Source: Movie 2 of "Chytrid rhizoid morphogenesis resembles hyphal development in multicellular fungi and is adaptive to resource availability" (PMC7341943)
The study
The authors film living cells of Rhizoclosmatium globosum JEL800, a single-celled aquatic chytrid. Its cell body (thallus) attaches and feeds through threadlike rhizoids that contain no nuclei. They trace the rhizoids in 3D with neuron-tracing software and measure their form under several conditions.

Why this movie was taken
It appears to be one of five replicate time series (Movies 1-5) used for the basic description of development, with no inhibitor treatment mentioned. The file's caption is only "Movie 2", so this comes from the text. Cells are imaged by confocal z-stacks; the paper's stated label for rhizoid imaging is FM 1-43, a plasma membrane dye, shown here in grey. The single panel is a tilted 3D view in a white bounding box with x, y, z axes. The printed clock runs from 01:00 to 11:00, read as hours:minutes; 21 frames imply about 30 min per frame. The clock's zero point, growth medium and scale are not given.

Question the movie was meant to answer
How do the thallus and rhizoid system change in size, shape and branching over time?

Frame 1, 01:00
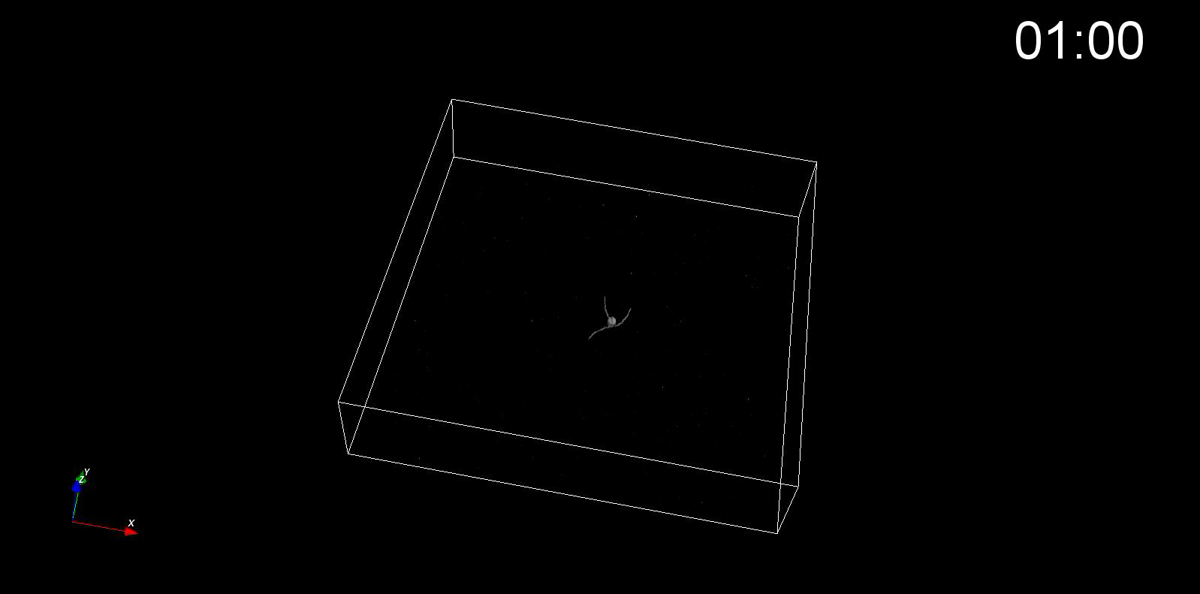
A single chytrid germling has already made the switch from settled cell to anchored, rhizoid-bearing cell. Its small rounded thallus carries three thin, curved rhizoid arms, each a few thallus diameters long and without obvious side branches. Two of them run in opposite directions from what looks like a common point at the thallus base, so they may be the first fork of one short main rhizoid; the third appears to leave separately, though the tilted view could hide a shared origin.

In chytrids generally, a swimming zoospore settles, loses its flagellum, builds a wall and puts out a rhizoid. The thallus keeps the nucleus and later divides its contents into new zoospores, while the rhizoids anchor the cell, secrete enzymes and absorb nutrients. Because rhizoids contain no nuclei, their growth must draw on the thallus for gene products. Extension probably depends on adding membrane and wall at the tips, supported by actin.

FM 1-43 marks plasma membrane and can enter internal membranes by endocytosis, so the signal outlines the living cell but does not report wall or nuclei. The series asks how this one cell divides growth between enlarging its body, lengthening its rhizoids and making new branches.

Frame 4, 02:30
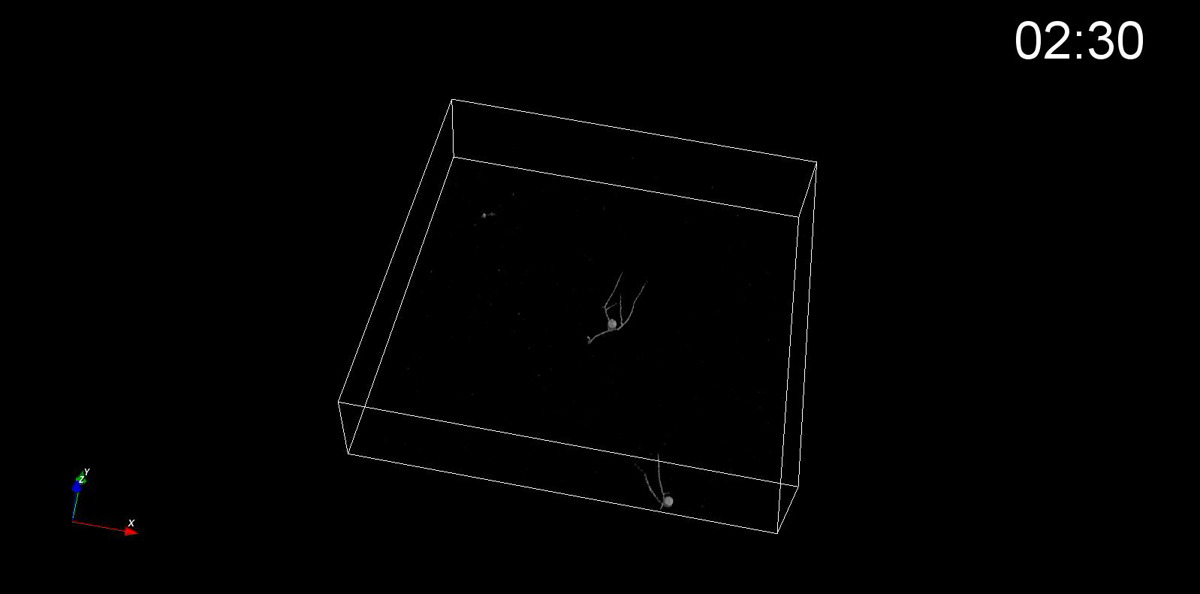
The germling has begun building a branched network, putting growth into its rhizoids while its thallus barely changes size. The right-hand arm of the opposed pair sprouts a side branch close to the thallus by 01:30, and both then lengthen. The separate third arm extends early and gains a side branch partway along by 02:00. These two branches arise behind existing tips, so new growth sites are probably being set up along the rhizoid flank by local delivery of membrane and wall material. The remaining arm gains little length, and its end hooks and possibly forks.

Between 02:00 and 02:30 the outer part of the third arm points in a new direction from its branch point. It probably swung as a flexible, weakly attached filament, though withdrawal and regrowth is possible.

A second cell, already carrying two long rhizoids, appears at the volume's near edge by 02:00. It probably drifted in, since such arms are unlikely to have formed within 30 minutes.

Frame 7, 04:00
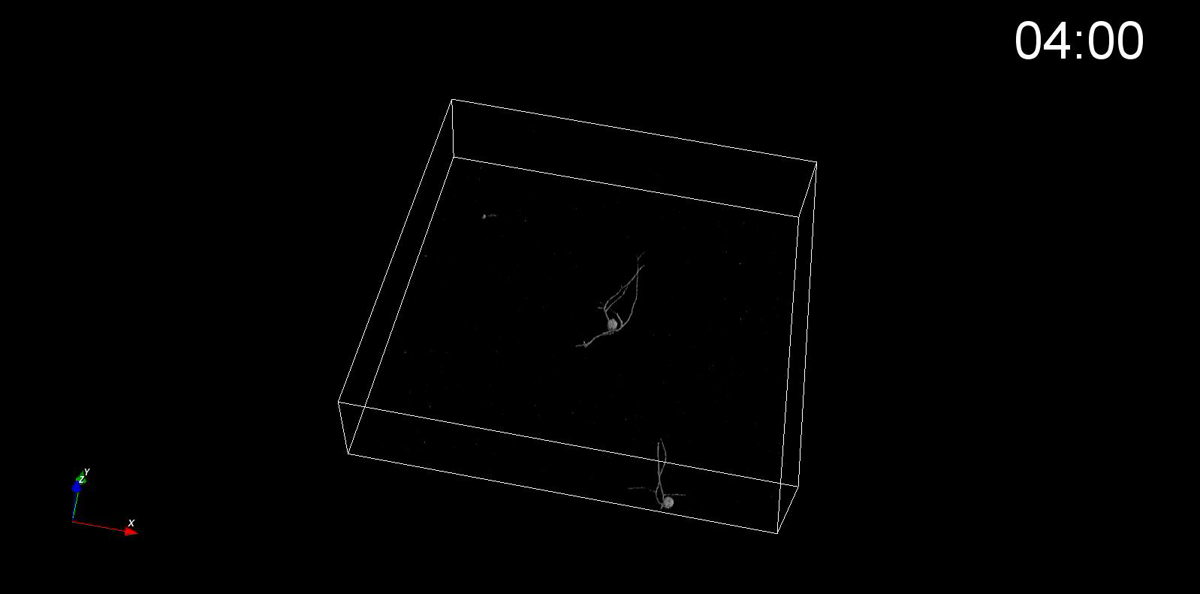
The germling is now multiplying its growing tips while its thallus also widens, by about a tenth. The arm that had hooked sends a new branch outward from its end by 03:30, confirming the fork suspected earlier; its other, upright tine lengthens by 03:00 and then looks much shorter. The third arm's side branch lengthens to run beside its parent, and short new branches appear at the parent's bend. The right-hand arm extends and its tip appears forked by 04:00. Branches thus arise both at or near tips and well behind them, so several sites are probably drawing on thallus-made membrane and wall material at once.

The third arm's outer part swings again by 03:00 with little change in length, which favours a flexible, loosely held filament over withdrawal and regrowth. The branch near the thallus also tilts and looks much shorter, like the upright tine; foreshortening or real retraction could explain both.

The second cell stays put, widens its thallus too and grows new rhizoids on both sides near it, so this pattern is not unique to one cell.

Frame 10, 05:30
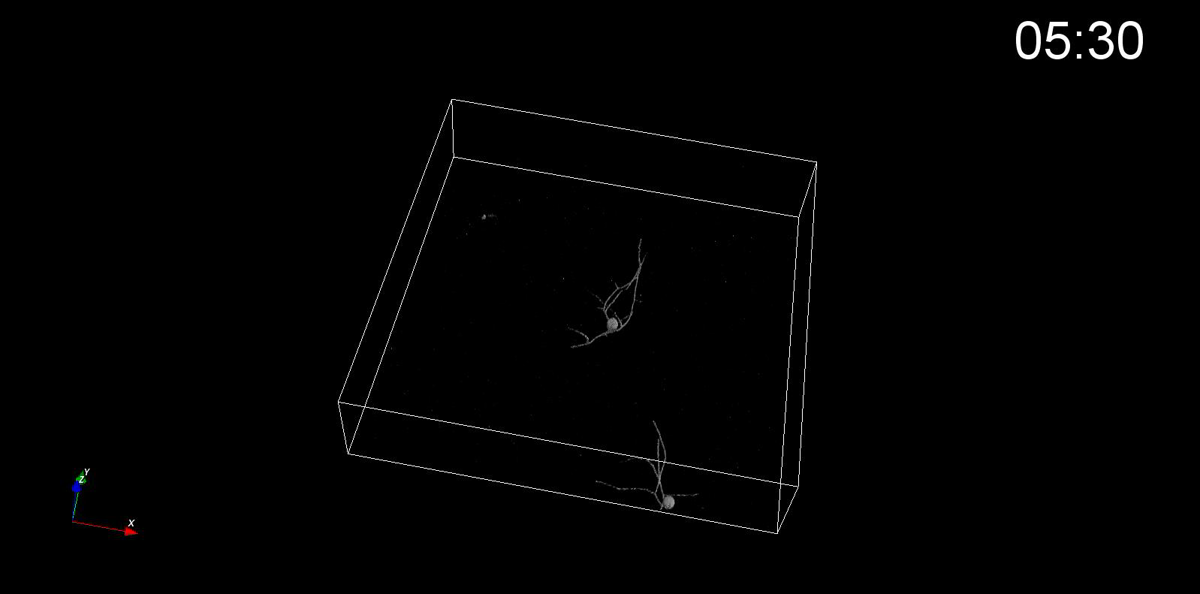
The germling is extending its recently formed branches while continuing to add new ones, so growth is spread across several tips rather than one leading tip. The formerly hooked arm's upright branch reaches farther by 05:00, partly by swinging back into view, since it had already looked fairly long at 03:00 before appearing shortened. The right-hand arm's fork becomes unequal as one tine outgrows the other. A faint new branch extends from the third arm's bend, and by 05:30 a tiny stub shows below the base of the hooked arm, close to the thallus. The thallus grows at the same time, widening by roughly 15 percent, so the cell is feeding its own body as well as exporting new membrane and wall material.

The hooked arm's branch bends outward by 05:30 while its base stays fixed. The third arm's outer branches also spread apart, then lie close to the right-hand arm again. Fine outer branches therefore seem loosely held; apparent contact in this view does not show fusion.

The second cell roughly doubles the reach of one lateral rhizoid and adds a branch to its upright rhizoids, while its thallus widens more modestly.

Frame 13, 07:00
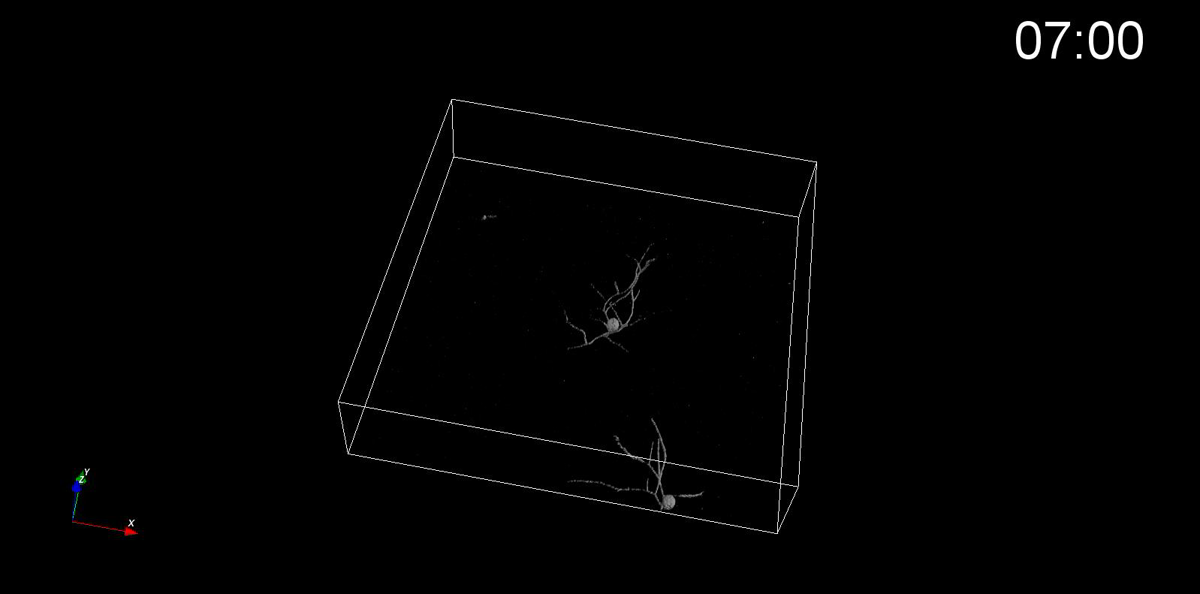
The germling is now filling in its network, adding branches close to the thallus while its longest arms gain little reach. By 06:00 a faint rhizoid extends from the arm base, and the tiny stub below the thallus has become a short branch that lengthens severalfold by 07:00. The right-hand arm grows a side branch midway along its older shaft. Where it overlaps the third arm, several fine tips spread apart, though their parentage is unclear. Older rhizoid thus remains able to start branches, probably because membrane and wall delivery is not reserved for the leading tips. More branches should add absorptive surface, and those leaving near the base also begin to open sides of the thallus that had no rhizoid.

The hooked arm's upright branch also lengthens. Several thin branches change angle with their bases fixed, again suggesting loose outer filaments; their dotted signal need not mean breakage.

The second cell extends its longest lateral rhizoid and adds short branches near its base and on its upright rhizoids, while its short opposite rhizoid stops gaining length from 06:00. Both thalli widen by roughly a tenth, so uptake is supporting body growth alongside the rhizoids.

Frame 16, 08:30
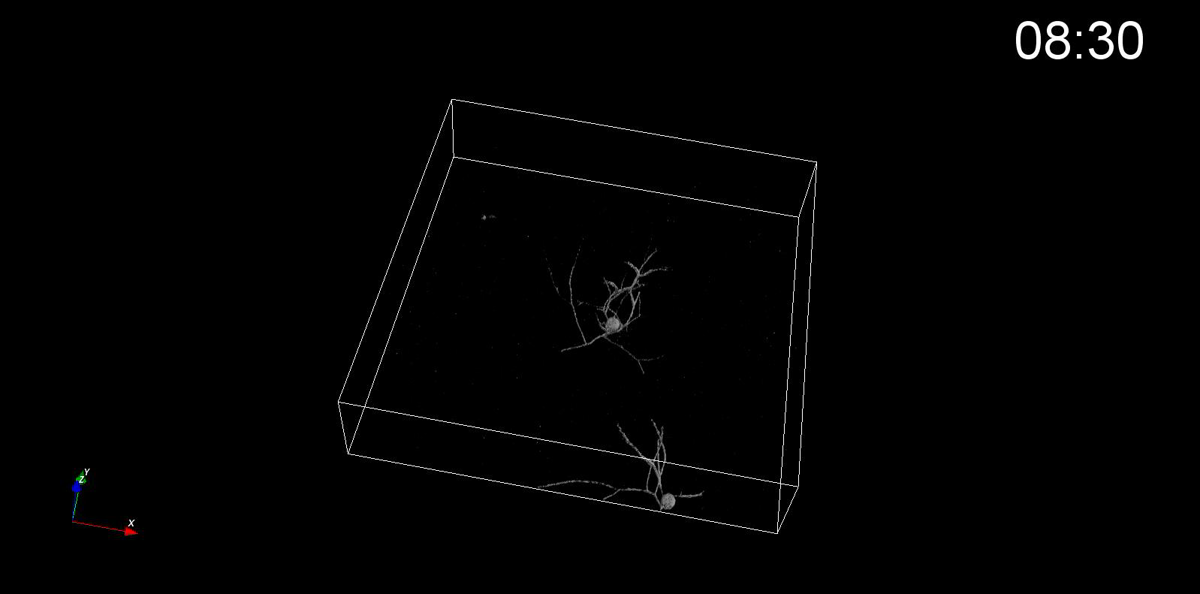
The germling now pushes into new territory, mainly through younger branches rather than its oldest arms. The rhizoid below the thallus lengthens steadily and forks near its end by 08:00; both tines then extend, so a branch that began as a stub has become a branching axis itself. The hooked arm's upright branch comes to reach about two and a half times farther, most abruptly between 07:30 and 08:00. Some of that jump is probably a flexible filament swinging into fuller view, but its further reach by 08:30 supports real growth. By 08:30 it also carries a faint second limb that leaves it partway along.

The overlapping right-hand and third arms gain little reach, while short branches thicken the network near the thallus. Filling in and exploration thus run together.

The second cell's longest lateral rhizoid advances steadily and its side branch lengthens, until both tips meet the near face of the imaged volume at 08:30; later growth beyond it would be unseen. Both thalli continue their slow widening, so this outward push is not made at the cost of body growth.

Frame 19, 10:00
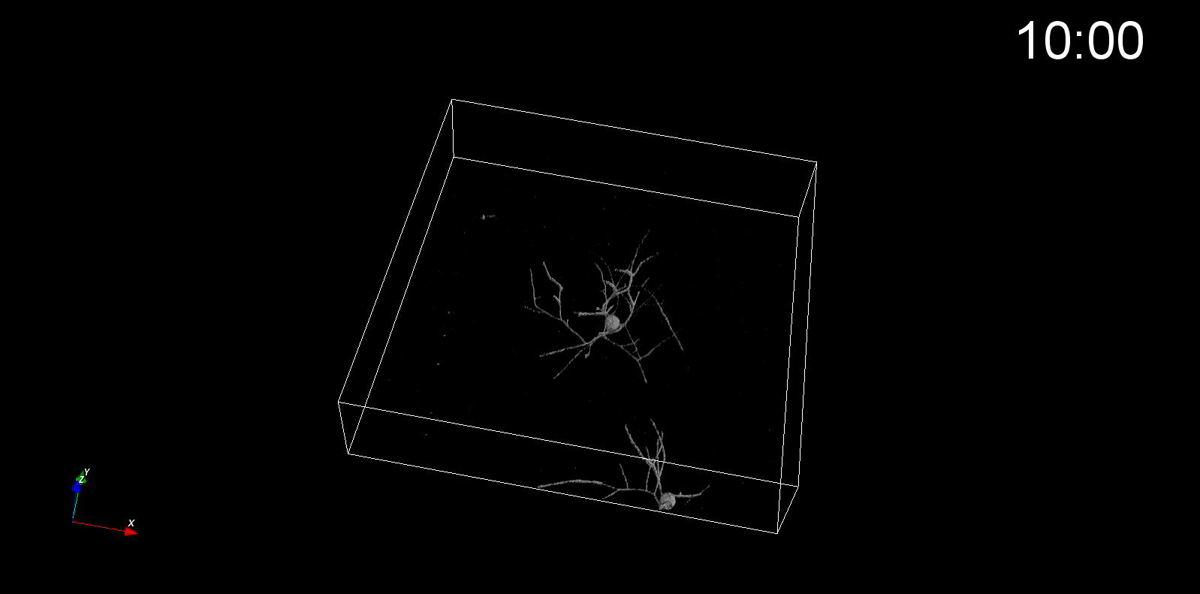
The germling is now multiplying branches of higher order, so its network becomes denser and spreads to more sides of the thallus. The two limbs of the hooked arm's upright branch swing outward by 09:30 and carry short side branches by 10:00. The hooked arm's older shaft also produces a new branch near the thallus: a blunt, bright-ended filament first seen at 09:00, which changes direction from one half hour to the next. A long, straight branch, faint at 09:30 and clear by 10:00, leaves the same region, though this view cannot show whether the two share a base. Mature rhizoid thus still starts new tips.

One tine of the rhizoid below the thallus lengthens, and a thin filament from the overlapping arms appears to cross it by 10:00; this view cannot show whether they join. A rhizoid beside the thallus looks thicker, perhaps because two branches overlap.

The second cell's main lateral rhizoid and its older side branch show no further reach, but both end at the near face of the imaged volume, so they may have grown out of it. A stub on the lateral rhizoid at 09:00 lengthens severalfold by 09:30. The first thallus widens by about a tenth and the second slightly less, so body growth continues beside branching.

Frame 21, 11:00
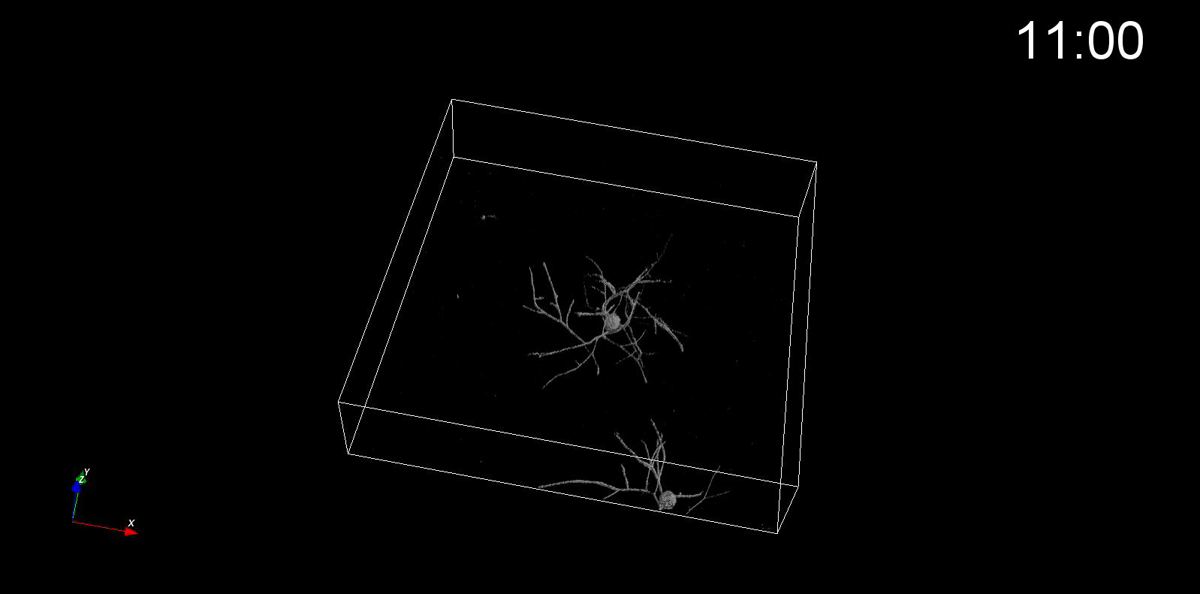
The germling is still building its network at the end of the series, mostly by thickening it with side branches. The hooked arm's upright branch turns a tiny bump below its fork into a short branch by 10:30, longer at 11:00. The long branch from the hooked arm's shaft bends away from the arm and gains a side twig; it now seems to fork from the short, blunt-ended rhizoid, which has also lengthened. The rhizoid crossing the outer right side gains several side branches and looks thicker, perhaps through overlap. The tine that crossed it has swung upright by 10:30 and no longer reaches it by 11:00, which argues against fusion; its shorter look could be foreshortening or retraction.

The second cell's main lateral rhizoid still ends at the near face of the imaged volume. A thin, forked filament, faint at 10:00, becomes long and clear beside its short opposite rhizoid. It may be a new rhizoid, but its base is not seen and one limb ends close to that same face, so it could have entered from outside.

Both thalli are still widening slowly and neither releases zoospores, which fits a feeding, immature thallus: in this species zoospore formation follows once the thallus has reached full size (PMC8887899). The nuclei-free rhizoids are therefore probably still supplied from a growing body.

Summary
The chytrid thallus holds the nucleus and probably supplies membrane and wall material to nuclei-free rhizoids, which grow, branch and add absorptive surface. The first germling has three simple arms at 01:00. By 04:00 it has forked at or near tips and sprouted branches well behind them. Between 05:30 and 07:00 it adds branches close to the thallus, and by 08:30 younger branches, including one that began below the thallus as a stub, reach new ground. From 09:00 to 11:00 it adds higher-order branches on several sides, turning a lopsided system into a roughly radial one. The second cell, first seen at 02:00 already carrying long rhizoids, also branches and extends, but it lies at the near face of the imaged volume, so its system is only partly seen.

Both thalli enlarge steadily throughout. The first widens about 1.85-fold between 01:00 and 11:00 and the second about 1.6-fold from 02:00, so each cell feeds its own body while building rhizoids. Neither thallus visibly releases zoospores, which fits the growing, rhizoid-building stage known in this species as the immature thallus (PMC8887899).

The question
The movie answers in outline, for size and branching more than for true length or angle. The first cell's visible rhizoid length, as projected in this view, rises roughly 15-fold and gains faster late than early. Tip number rises from three at 01:00 to several by 04:00, more than ten by 07:00 and probably a few dozen at 11:00. Shape changes from a few arms to a dense, many-sided network, through both tip forks and side branches on older shafts. The thallus stays round; if spherical, a 1.85-fold width means about a sixfold volume, so rhizoid length outpaces body growth. The thallus signal stays about equally bright, so staining does not explain its widening. Frames 01:00, 04:00, 07:00 and 11:00 show the sequence best. The tilted view, overlap, faint filaments and missing scale prevent true lengths, angles or rates, which need the 3D traces. Replicate Movies 1 and 3 show the same growth of thallus and network.

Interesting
1. Older rhizoid shafts keep starting branches far from the thallus (07:00 to 11:00). Branch sites may be set locally, without a nearby nucleus. I am confident of the branching, not the mechanism. In other chytrid work, actin lies along the rhizoids and disturbing it causes hyperbranching (PMC10512372), so actin may restrict where branches start. Test: image actin and secretory vesicles before emergence, with low-dose actin inhibition.

2. Some early tips stop gaining reach while side branches keep appearing: the first cell's overlapping arms after about 05:30, and the second cell's short lateral rhizoid from 06:00. Growth may be redirected to younger tips. Confidence is low to moderate, since a tip may turn along the viewing depth or leave the stack. The second cell's long lateral rhizoid should not be counted: it and its side branch stop together at 08:30 where they meet the volume's near face. Test: ablate single tips with a laser in a larger volume and count new branches.

3. Outer branches swing about fixed bases; the hooked arm's upright limbs lie farther outward at 11:00 than at 08:30. Rhizoids may anchor mainly near the thallus and explore loosely beyond. Confidence is moderate; drift in the medium or changing growth direction could contribute. Test: apply gentle flow and compare plain with adhesive or chitin surfaces.

